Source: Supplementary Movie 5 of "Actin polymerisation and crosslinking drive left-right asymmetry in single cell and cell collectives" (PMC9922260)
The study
The authors confine single human foreskin fibroblasts (HFF) to circular fibronectin islands of 1800 µm², and groups of cells to rectangular islands. They perturb actin regulators by knockdown or drugs and ask how actin organisation and left-right asymmetry depend on them. In the circular cells they follow radial actin fibres, which originate from focal adhesions at the cell edge, and transverse fibres, which move towards the cell centre.

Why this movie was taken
It is a drug washout test. One live cell on a circular pattern expresses fluorescent LifeAct, which labels actin (yellow). The recording begins in latrunculin A, which sequesters actin monomers (the paper uses a low dose, 20 nM; the dose is not restated for this movie). The drug is then removed during filming; labels in the frames, such as +LatA, mark the drug condition. Single panel, frames 3 min apart, printed clock from 0 to 225 min. Scale bar 10 µm.

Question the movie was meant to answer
How are the actin fibres arranged and how do they move while the drug is present, and does anything change after it is removed, and if so when and how?

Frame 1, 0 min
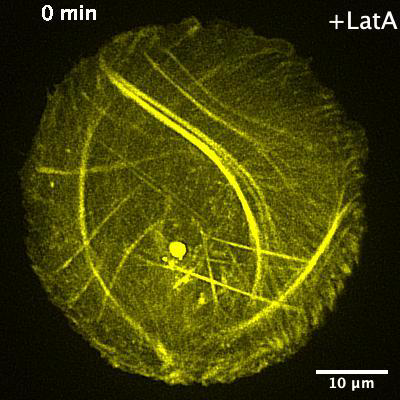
This human fibroblast has spread to fill its round fibronectin island, so cell shape is fixed and any asymmetry must come from its own actin network. In such cells, radial fibres grow inward from focal adhesions at the edge as actin subunits are added at the adhesion end, a process formins are known to drive. Transverse fibres rich in myosin II lie across them, contract and move toward the centre. In untreated cells, this coupled system can tilt the radial fibres to one side and set the whole array swirling. Latrunculin A binds actin monomers and limits this growth; washing it out tests whether the cell can rebuild order once monomers are available again.

Under the drug, the cell still holds polymerised actin and stays spread, so the block is partial. The edge keeps short, roughly radial LifeAct-labelled stubs, probably anchored at adhesions, but few extend far inward and no regular radial array is present. Instead, a few thick, curved bundles arc across the cell, probably transverse fibres, crossed by straight fibres at mixed angles. The compact bright bodies near the centre are probably actin aggregates, though LifeAct alone cannot identify them. Whether anything is flowing or swirling cannot be judged from one frame.

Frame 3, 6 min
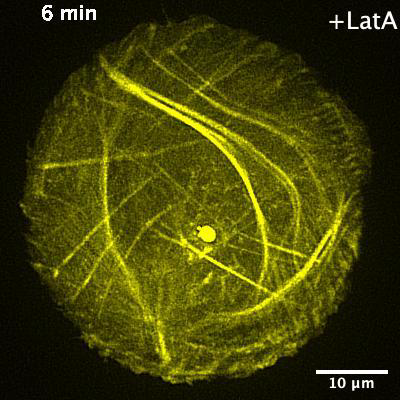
Under latrunculin the actin network is still mobile, so the drug has not stopped contraction or fibre growth. The arc on one flank moves inward about 3 µm in 6 min and loses much of its curvature, while its ends stay near the cell edge. That is what a myosin-tensed bundle anchored at its ends would do, though myosin is not labelled here. Where straight fibres cross this arc it is slightly kinked, suggesting they are linked. Two of these fibres keep their outer ends near the edge but now reach farther inward, probably because subunits still add at their adhesions as the arc drags them.

Movement does not simply converge on the centre: the thick bundle opposite shifts and bows away from the advancing arc, and a strand splits from it. This weakens my reading of that bundle as an ordinary inward-moving transverse fibre. The dense central body travels about 4–5 µm the same way, so interior flow or tension probably carries it. The array shows lopsided drift, with no coherent swirl yet.

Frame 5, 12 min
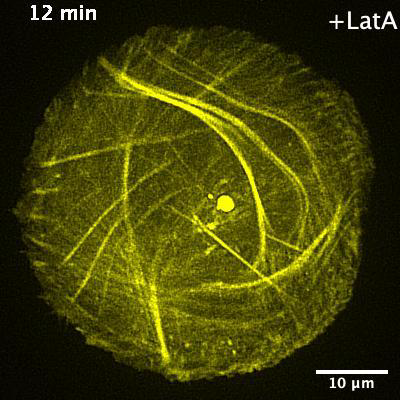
The network under latrunculin stays contractile and now pulls inward from two sides. The arc on the first flank advances another 3 µm or so at an unchanged pace of about 0.5 µm/min, and the bundle below the centre sweeps inward by up to 4 µm at its free-looking end, with fainter arcs following behind it. The thick bundle opposite scarcely shifts, and its outer strands bow slightly outward.

The dense central body turns from its earlier course and moves about 5 µm in 6 min, largely with the lower bundle, so it probably reports local pull. One straight fibre crossing the first arc loses its edge anchor: its outer end leaves a bright spot near the margin at 9 min, and by 12 min the fibre sits about 2 µm further in. Its inward reach is therefore now due at least partly to sliding, not only growth as I suggested. Its neighbour stays anchored and bends, probably under the same pull. Movement remains uneven, without coherent rotation.

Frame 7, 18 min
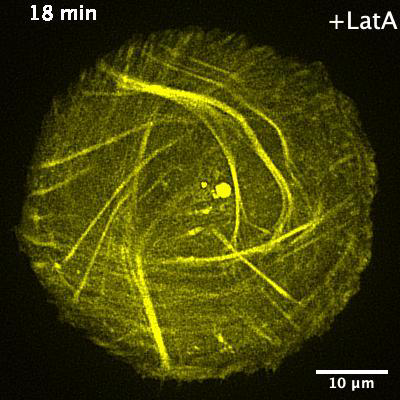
The cell's contractile network now draws in from nearly every side, with a sideways component as well. The thick bundle opposite the first arc, until now reluctant, advances 2–2.5 µm, so it behaves as a transverse fibre after all. The lower bundle moves almost 4 µm and straightens, with many fine arcs lying between it and the edge.

On the first flank and below it, radial fibres keep their outer ends near the margin while their inner ends swing clockwise in this view, the first shared tilt. One-sided drift does not explain this fully, because drift would cancel around the circle. The left, lower and upper-left parts of the network all move clockwise and only the right side stays behind, leaving a net clockwise circulation. A swirl is therefore starting, unevenly; the dense central body moves about 2 µm without clearly orbiting.

Fibre linkage is uneven. The straight fibre crossing the lower bundle has its inner end retreat outward as the bundle advances, suggesting slippage or end loss. Elsewhere an edge stub lengthens by several micrometres, probably by assembly at its adhesion, supporting a partial drug block.

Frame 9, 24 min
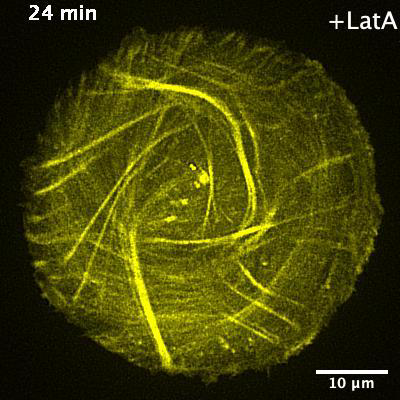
The contractile network is closing around the cell centre, fastest along the right limb of the thick upper bundle, which sweeps inward about 5 µm (0.8 µm/min). The lower bundle advances about 2.5 µm, and its outer part thins as the bright portion draws inward, so tension probably pulls the two bundles together.

On the left flank and below it, radial fibres gain about 3 µm while their outer ends hold at the margin. That is best explained by subunits adding at adhesions, since sliding would have moved those ends. Another fibre now reaches in from the right edge. The fibre that crossed the lower bundle instead shortens from roughly 16 to 6 µm, favouring breakage or disassembly over slippage alone.

Fibres on the left, below and at lower right now share a clockwise tilt, and they move the way they lean: these sectors sweep clockwise, and the network as a whole has a net clockwise turn of roughly 0.1–0.25 µm/min halfway out. The upper right is the exception, its thick limb moving inward, not around. The central bodies lag, drifting together about 3 µm toward the upper left without orbiting. This is an uneven clockwise swirl superposed on strong contraction.

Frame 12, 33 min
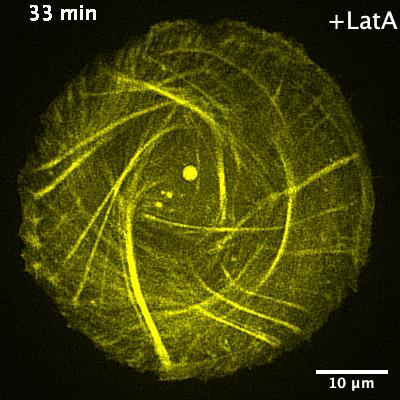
With latrunculin still present, the actin array is becoming a pinwheel: radial fibres on the left, bottom, lower right and right all have inner ends deflected clockwise. Two lower-right fibres reach about 4–5 µm farther inward while their outer ends stay near the margin, most simply explained by continued assembly at adhesions.

A new transverse arc condenses along the right side and moves inward about 0.4 µm/min. The right-hand radial fibre kinks where this arc crosses it, so the two are probably linked and the arc's pull may help bend it. The older upper bundle's right limb moves in another 4 µm and thins, probably losing actin as it contracts.

The lower bundle pivots clockwise, its left end rising about 3 µm, and a thin extension joins it to the right edge; it may be a tilted radial fibre rather than purely transverse. The small satellites around the round central body are no longer seen, through fusion or a change of focus, and the remaining bodies drift with little orbiting. The array's clockwise motion persists, fastest at left and below and now beginning at right, with only the top still. The tilt is therefore accompanied by a sustained, if uneven, clockwise swirl.

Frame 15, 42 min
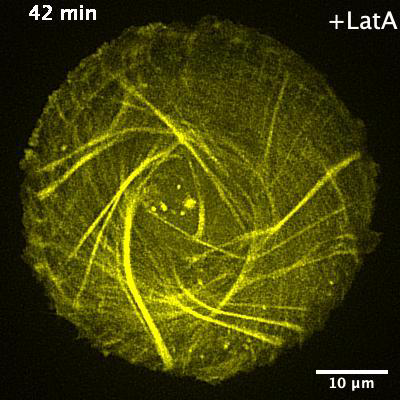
The clockwise pinwheel now winds tighter under latrunculin, mainly in the right half of the cell. The right-hand radial fibre keeps its outer end at the margin while its kink, where the condensing arc crosses it, moves about 5–6 µm inward and clockwise. The segment outside the kink lengthens from roughly 10 to 16 µm, so the adhesion is probably still adding actin as the arc pulls. The arc speeds up slightly to about 0.6 µm/min. The lower bundle swings its right end some 20° clockwise, kinking at the same arc.

The upper bundle straightens and advances about 5 µm, bending the attached left fibres and leaving its old right limb as a thin, separate strand. A clockwise-tilted fibre from the upper right edge extends the pinwheel there, but the thick bottom fibre barely moves.

The centre now joins the turn. The large central body drifts about 4 µm, and the lines joining it to two smaller bodies on its left rotate about 30–40° clockwise in 9 min. Because bodies drifting together would keep those lines parallel, this is real rotation, matching the sense of the surrounding fibres. The large body then becomes smaller and ragged, possibly breaking up or leaving focus.

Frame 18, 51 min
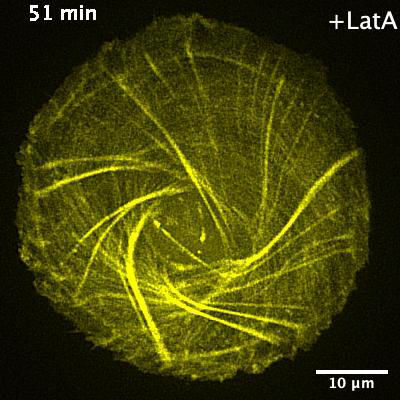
The latrunculin-treated cell has now filled in its pinwheel: the formerly sparse upper sector gains several radial fibres, all leaning clockwise. One lengthens inward by roughly 8–10 µm while its outer end stays put. Assembly at adhesions would explain this, although bundling of actin already there could also make fibres more visible. A new arc crosses them near the margin.

The right-hand fibre's bend advances another 5–6 µm and its outer segment lengthens about as much. The crossing arc merges into the tangle below the centre, smoothing the kink. The upper bundle steepens and moves in about 5 µm; anchored near the upper-left margin, it now looks more like a tilted radial arm than the transverse fibre I called it.

The strand it left behind shrinks from about 11 to 2 µm almost in place, suggesting disassembly, and the central bodies largely disappear, through dissolution or defocus. Clockwise sweeping remains strong through the right half and the lower right but has stalled on the left, where the fibres' inner parts sink toward the lower fibres and their tilt flattens. The swirl persists, then, but contraction of similar speed keeps it uneven.

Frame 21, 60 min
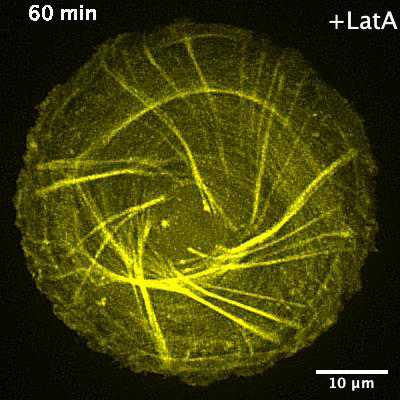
The cell is now assembling long transverse bundles while still under latrunculin. The faint arc near the upper margin moves inward steadily at about 0.5 µm/min, nearly 5 µm in all, and lengthens until it spans most of the upper half. It probably gathers filaments and myosin II as it sweeps in. Another arc has appeared behind it near the margin, suggesting repeated arc formation. The radial fibres it crosses keep their outer ends near the edge, and the upper-left one is more curved, consistent with linkage.

At the lower left a second bundle condenses by 57 min and joins the inner parts of the bottom, lower-right and right fibres. Inside this junction the bottom fibre thins, the short central fibre shrinks from about 8 to 3 µm, and a left fibre loses roughly 4 µm, probably by inner-end disassembly. The right fibre straightens and moves inward, slightly easing its clockwise tilt. Clockwise sweeping slows to about half its earlier pace and survives mainly in the upper and right sectors, while the left and bottom nearly stop, so contraction toward the centre now outweighs rotation.

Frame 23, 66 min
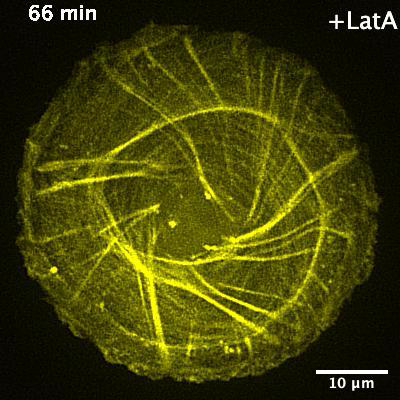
The cell is closing its transverse bundles into an almost continuous contractile ring while latrunculin is still present. The upper arc moves inward about 2.5 µm, and a previously faint right-hand arc condenses and lines up with it, closing in at roughly 0.5 µm/min; on the left it approaches the lower-left bundle. Alignment and gathering of filaments by myosin II would explain this, though myosin is unseen.

Where the ring crosses them, two right-hand fibres bend, supporting linkage. An upper radial fibre keeps its outer end at the margin, while its segment outside the arc lengthens by about 2.5 µm and tilts further clockwise, as expected if its adhesion adds actin as the arc pulls. The lower-right fibres differ: their bright outer ends retreat 2–3.5 µm, suggesting sliding or loss of anchorage.

The lower junction is not stable, because an inner strand peels away and moves about 2.5 µm toward the centre. Clockwise sweeping weakens further and is now found mainly in the upper sectors. Central bodies shift only 1–2 µm and do not follow it, so inward contraction outweighs rotation.

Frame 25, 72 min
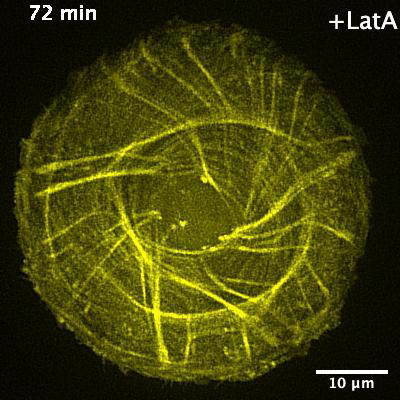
The contractile ring now closes along the bottom but opens at the upper right, still under latrunculin. The faint arc near the lower margin condenses by 69 min, joins the right-hand arc and sweeps about 4 µm inward (0.7 µm/min), faster than the upper arc (0.3 µm/min). At the upper right the link fades, and the upper arc instead runs into fibres reaching both side edges, so the ring is probably remodelling its connections.

Edge stubs joined to the ring at the bottom and right lengthen by roughly 2–3 µm while their outer ends stay near the margin, as expected if adhesions keep adding actin under pull. New arcs behind the ring, at left and bottom, support repeated arc formation.

The swirl is at its weakest and is split. The upper fibres still sweep clockwise, but the new right-hand stubs lean slightly the other way, and bodies and fibre tips around the central disc shift about 1.5–2.5 µm anticlockwise. Each part may be following its local arc, so the rotation seen earlier is for now no longer shared across the cell. A faint strand outside the lower-right fibre weakens my suggestion of lost anchorage.

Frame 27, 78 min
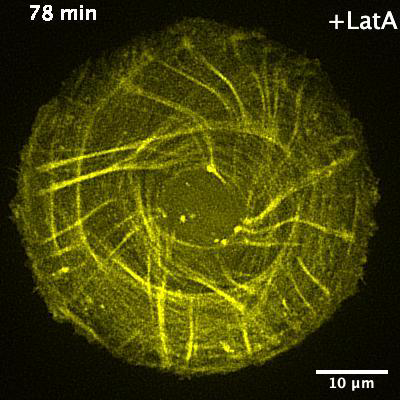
The cell is renewing its contractile belt from the margin while the older, inner network thins, all still under latrunculin. On the left, a short arc near the edge moves in about 4.5 µm (0.75 µm/min) and grows into one of the cell's longest transverse bundles, with another already behind it. Fine concentric arcs also fill the left, bottom and right periphery. The lower ring closes at about 0.5 µm/min and the upper arc at only 0.2, and both fade, perhaps losing filaments as they contract.

The upper radial fibres keep their outer ends near the margin while their inner parts swing 2–3 µm clockwise and curve more, so the tilt deepens there. The thick right-hand fibre instead thins, and its inner end withdraws about 2.5 µm toward the edge, ending in a bright body, probably a collapsed bundle tip. A lower-left fibre loses its outer half, so anchorage is uneven. Clockwise sweeping revives in the upper and left sectors, but the bottom and the bodies around the central disc do not join it, so the swirl remains regional.

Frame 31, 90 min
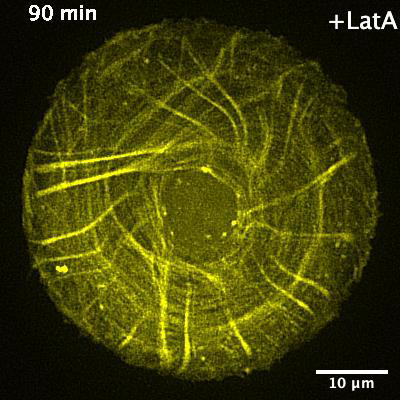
The contractile belt is collapsing onto the cell centre and disassembling there while the margin supplies its replacements, all still under latrunculin. The left arc moves in about 4 µm and the lower bundle's inner part about 5 µm, both at 0.3–0.4 µm/min. Older lower segments fade as they reach the rim of a smooth, fibre-free central disc, probably the nucleus or the area under it. A new transverse arc condenses on the right and extends toward the bottom by 90 min.

Radial growth continues: a left fibre and two lower-right stubs lengthen by 3–4 µm while their outer ends hold, as expected from subunit addition at adhesions. The lower-right stubs, which I noted leaning the opposite way, lose that lean and swing slightly clockwise as they cross the new arc, so its pull may contribute. The bottom-right fibre also tilts further clockwise.

Clockwise motion has spread again to every sector of the fibre array, slow (about 0.1 µm/min) but more even than before. The bodies around the disc barely take part, so the fibres turn around a nearly still centre.

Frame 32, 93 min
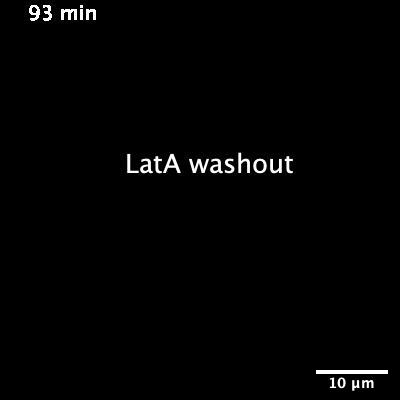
The fibroblast is not visible at 93 min: this frame only marks the removal of latrunculin A, so the missing LifeAct signal does not mean the actin has been lost. Nothing can be said about fibre growth or movement across this step.

Latrunculin binds actin monomers reversibly, so as it diffuses out the freed monomers should again become available for filament growth, including formin-driven growth at adhesions. The state to compare against is the one at 90 min: radial fibres anchored at the edge with a spreading clockwise tilt, transverse arcs closing inward, and slow clockwise turning in every sector of the fibre array.

My opening note framed washout as a test of whether order can be rebuilt, but the cell already built much of that order under the drug. Direction may be the sharper test. In other work, untreated fibroblasts of this type swirl anticlockwise, and low-dose latrunculin makes confined keratinocytes swirl clockwise (PMC6432717), so the clockwise swirl here is probably a drug effect. If so, it should slow and reverse after washout.

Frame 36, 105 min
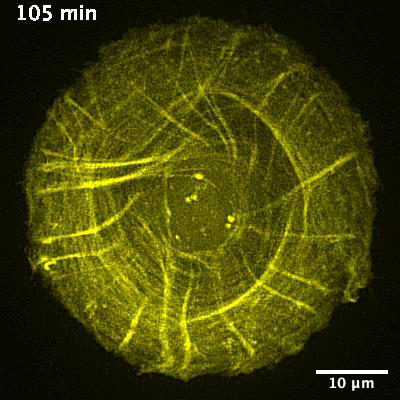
When imaging resumes, 15 min after the last view under drug, the fibroblast has kept its spread shape, edge-anchored radial fibres and concentric arcs. Washout has neither collapsed the array nor visibly reversed its tilt. Fibres on the left, right, bottom and lower right still lean clockwise toward their inner ends, though the upper sector is mixed. My prediction of unwinding is therefore unsupported so far, but one frame cannot show flow direction, and residual drug may still be leaving the cell.

On the right, a long transverse bundle now sweeps almost half a circle from top to bottom, with overlapping pieces near its middle. It is probably the arc that was condensing at 90 min, extended by end-to-end joining and myosin contraction. Left-hand radial fibres bend where fine arcs cross them, consistent with linkage. Freed monomers should now favour growth at adhesions, but the blank interval hides individual fibres, so no speed or lengthening can be credited to washout yet.

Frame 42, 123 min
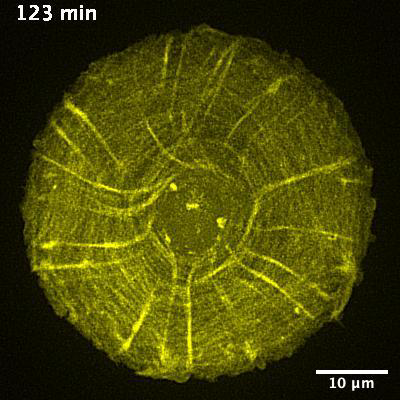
After washout the fibroblast's actin array straightens and its clockwise lean unwinds. The right and lower-right radial fibres keep their outer ends near the margin while the segments outside the closing arc lengthen by about 4–6 µm and point more directly at the centre. Freed monomers adding at adhesions would explain this, although similar growth occurred under the drug.

The right and lower arc closes about 5–6 µm onto the smooth central disc at roughly 0.3 µm/min, no faster than before, while fine concentric arcs fill the periphery more evenly.

On the left and upper left, fibres' inner parts sweep anticlockwise, and their outer segments now lean slightly that way although some tips still hook chockwise. Bodies along the disc's top and left also move anticlockwise by up to 4 µm; the right-hand one moves less, but the line joining it to the top body turns about 18° anticlockwise. My unwinding prediction, unsupported at 105 min, now gains support. The turn starts on the left, while the lower right still lags, and by about 117–123 min every sector moves anticlockwise, still slowly. The swirl has reversed within half an hour of drug removal, with the coarse arc still in place.

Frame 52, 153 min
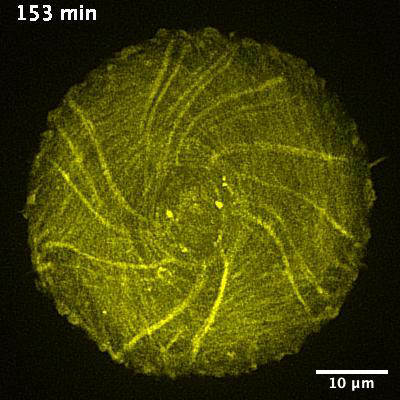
The fibroblast's slow anticlockwise turn grows into a strong, even whole-cell swirl within an hour of washout. Radial fibres in every sector keep their outer ends near the margin while their inner parts sweep anticlockwise, bending into a curved pinwheel. The sweep quickens to about 0.2–0.3 µm/min halfway out and is nearly equal all round. Bodies on the left, right and lower rim of the central disc orbit the same way, by roughly 30–50° in 30 min, so lopsided drift cannot explain the motion.

Radial growth accompanies the turn: the lower-left fibre nearly doubles, from about 9 to 16 µm, probably as recovered monomers add at its adhesion. The coarse right and lower arc closes onto the disc and disperses by 138 min, smoothing the kink in the right-hand fibre and leaving fine, evenly spaced transverse fibres. Because turning had already begun all round before the arc dispersed, losing that uneven pull was not needed to start it, though evenly distributed pull may help it speed up. In other work on such fibroblasts, tilting of radial fibres is attributed to filament twisting coupled to formin-driven polymerisation at adhesions (PMC6432717). Reversal from the clockwise swirl under latrunculin supports a drug-linked direction, though one cell cannot exclude timing alone.

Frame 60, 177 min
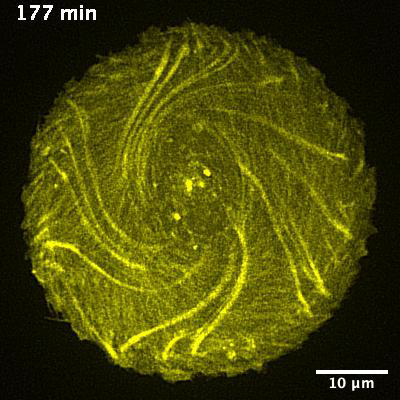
The anticlockwise swirl has become a sustained state, winding the radial fibres into long spirals rather than easing after the initial reversal. Their outer ends stay fixed at the margin while the inner parts sweep around in every sector: the right-hand fibre's inner end moves about 6 µm, roughly 0.3 µm/min, and the lower-left fibre bows about 3 µm the same way. Two bodies in the central disc also keep turning; the line joining them rotates about 25–30° anticlockwise between 162 and 177 min.

Many fibres lengthen as they wind. A left fibre grows from about 12 to 20 µm and a lower-right one from about 16 to 22 µm, best explained by continued assembly at fixed adhesions, with recovered monomers probably helping. Their inner portions now run nearly tangentially around the disc, probably carried by the rotating transverse network they are linked to. No coarse arc re-forms to distort the pattern, consistent with my suggestion that evenly distributed pull favours coordinated rotation, though it does not prove it.

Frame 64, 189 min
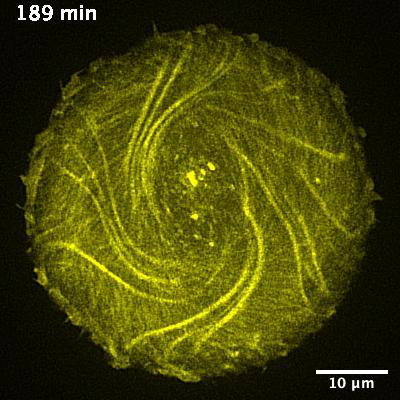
The anticlockwise swirl continues with little slowing, and the radial fibres feed it by winding further around the centre and lengthening. The centre does not turn as one rigid piece: lines joining different pairs of bodies in the disc rotate between almost nothing and about 25° in 12 min, averaging about 1° per min, so some bodies shear past others. Around it, the left fibres' inner ends travel 4–5 µm (about 0.4 µm/min), the right-hand one about 4 µm, and the upper group reaches 4–7 µm farther along the disc's flank.

Because their outer parts stay close to the margin, continued assembly at adhesions best explains the added length. Exact anchor positions are less certain, since a focus change dims the outer ends.

Neighbouring fibres at the bottom and left draw closer together as they wind, probably gathered by the contracting transverse network. The lower-left fibre loses its faint inner extension, which becomes a separate strand drifting anticlockwise. This suggests inner ends can break off or disassemble while outer growth continues, letting the swirl persist through turnover.

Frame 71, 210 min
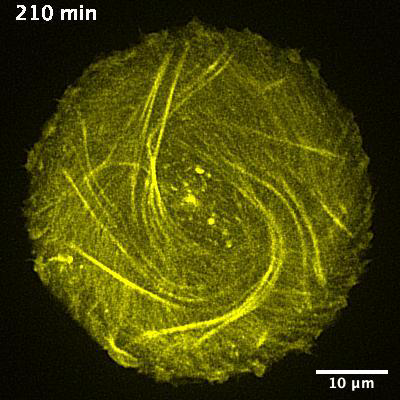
The anticlockwise swirl keeps turning, but growing tension is now probably gathering its fibres into fewer, thicker bundles. Bodies in the central disc keep orbiting, with those on the left rim moving toward the bottom and those at the bottom moving right. Lines joining different pairs turn by about 10–40° in 21 min, so the centre still shears as it rotates.

At the bottom, two radial fibres zip together over their inner portions from about 198 min, and their curved part bows about 2.5 µm outward. The upper fibres, previously side by side, converge to a pinch where a curved strand, clear by 207 min, links them to the left fibres. Crosslinking, with myosin pulling on that strand, would explain both, though neither is labelled. The upper group's inner ends still reach several micrometres farther around the disc.

Anchorage is less secure than I implied: the bottom fibre's outer end retreats about 2.5 µm, and the lower-left fibre separates from its outer hook, probably through sliding or breakage near adhesions, though defocus may exaggerate this. The swirl therefore tolerates local loss of anchorage.

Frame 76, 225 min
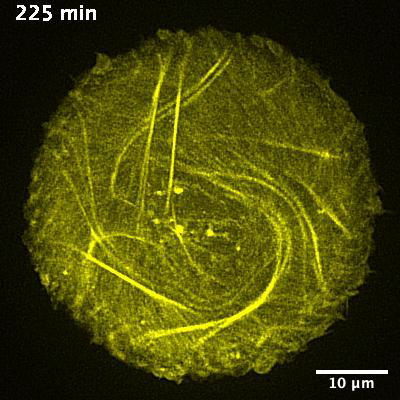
The anticlockwise swirl persists to the end of filming: lines joining bodies in the central disc turn about 20–40° in 15 min, at least as fast as before. Fibre links change much faster. The pinch in the upper group comes apart, its inner fan thins, and its fibres end straight and separate, so the gathering I described at 210 min was partly transient.

One upper fibre is pulled into a hook, its bend moving about 8–9 µm anticlockwise. The strand attached to the left fibres travels nearly as far (about 0.5–0.6 µm/min), drawing them into a V whose inner extensions fade; by 225 min a short bridge ties it to the lower-left fibre. Crosslinking, myosin pull and inner-end disassembly would explain this. The right-hand fibre reaches several micrometres farther over the disc, probably still assembling at its adhesion.

Overall, an uneven clockwise swirl under latrunculin gave way, within half an hour of washout, to a slow anticlockwise turn that grew by about an hour into a lasting swirl. One cell cannot exclude timing alone.

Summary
On its round island, the fibroblast anchors radial actin fibres at edge adhesions, where they probably grow by subunit addition. Transverse fibres cross them and contract inward, bending and carrying the inner parts they are linked to. Under latrunculin, growth and contraction persisted. From a sparse, irregular network at 0 min, coarse arcs formed near the margin and closed at about 0.2–0.8 µm/min. Radial fibres lengthened, took on a clockwise tilt and swirled clockwise: the turn began by 12–18 min, was strongest at 18–51 min, when central bodies also turned (about 30–40° between 33 and 42 min), weakened and became regional at 51–78 min, and was slow but present in every sector at 78–90 min.

The drug was removed at 93 min. At 105 min the clockwise lean remained. Anticlockwise sweeping was then seen first on the left, and by about 117–123 min in every sector, while fibres straightened and fine concentric arcs filled the periphery. The swirl strengthened until about 150 min and lasted to 225 min, roughly 1–1.3° per min among the fibres, while they lengthened, wound into spirals, bundled and sometimes detached.

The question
Under the drug, radial fibres lean clockwise and the array swirls clockwise, unevenly, on top of strong inward contraction. After removal the swirl reverses: anticlockwise motion starts at left by about 108–114 min, reaches the whole cell by about 120 min, less than half an hour after removal, and is strong and even by 150 min. The blank interval between 90 and 105 min hides the first response. This one cell cannot separate drug removal from time, but the paper's other recordings point to the drug: an untreated cell swirls anticlockwise, and another turns from anticlockwise to clockwise roughly half an hour after 20 nM latrunculin is added. Low-dose latrunculin also gives clockwise swirling in keratinocytes (PMC6432717).

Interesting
First, direction reversed before the coarse arcs had gone: every sector was turning anticlockwise by about 120 min, while the last coarse arc dispersed only by 138 min. Coarse arcs therefore do not set the direction, though losing them may let the swirl become faster and more even. I am fairly sure of the order and unsure of the cause. Imaging myosin II with LifeAct, and locally severing or inducing coarse bundles, would test it.

Second, the central bodies follow the swirl only loosely. They turned clockwise at 33–42 min, shifted slightly against the outer array at 60–78 min, and orbited anticlockwise after washout, with different pairs turning at different rates, so the centre shears. The disc is probably the nucleus or the cortex over it; in other work the nucleus follows the actin swirl (PMC6432717). A nuclear label and disruption of LINC-complex links would help.

Third, late in the swirl (198–225 min) fibres zipped together, were drawn into a pinch or a V, and some outer ends retreated. Winding tension may exceed what crosslinks and adhesions hold. This is tentative, since focus also changed. Labelled paxillin and α-actinin, with laser cuts measuring recoil, would test it.

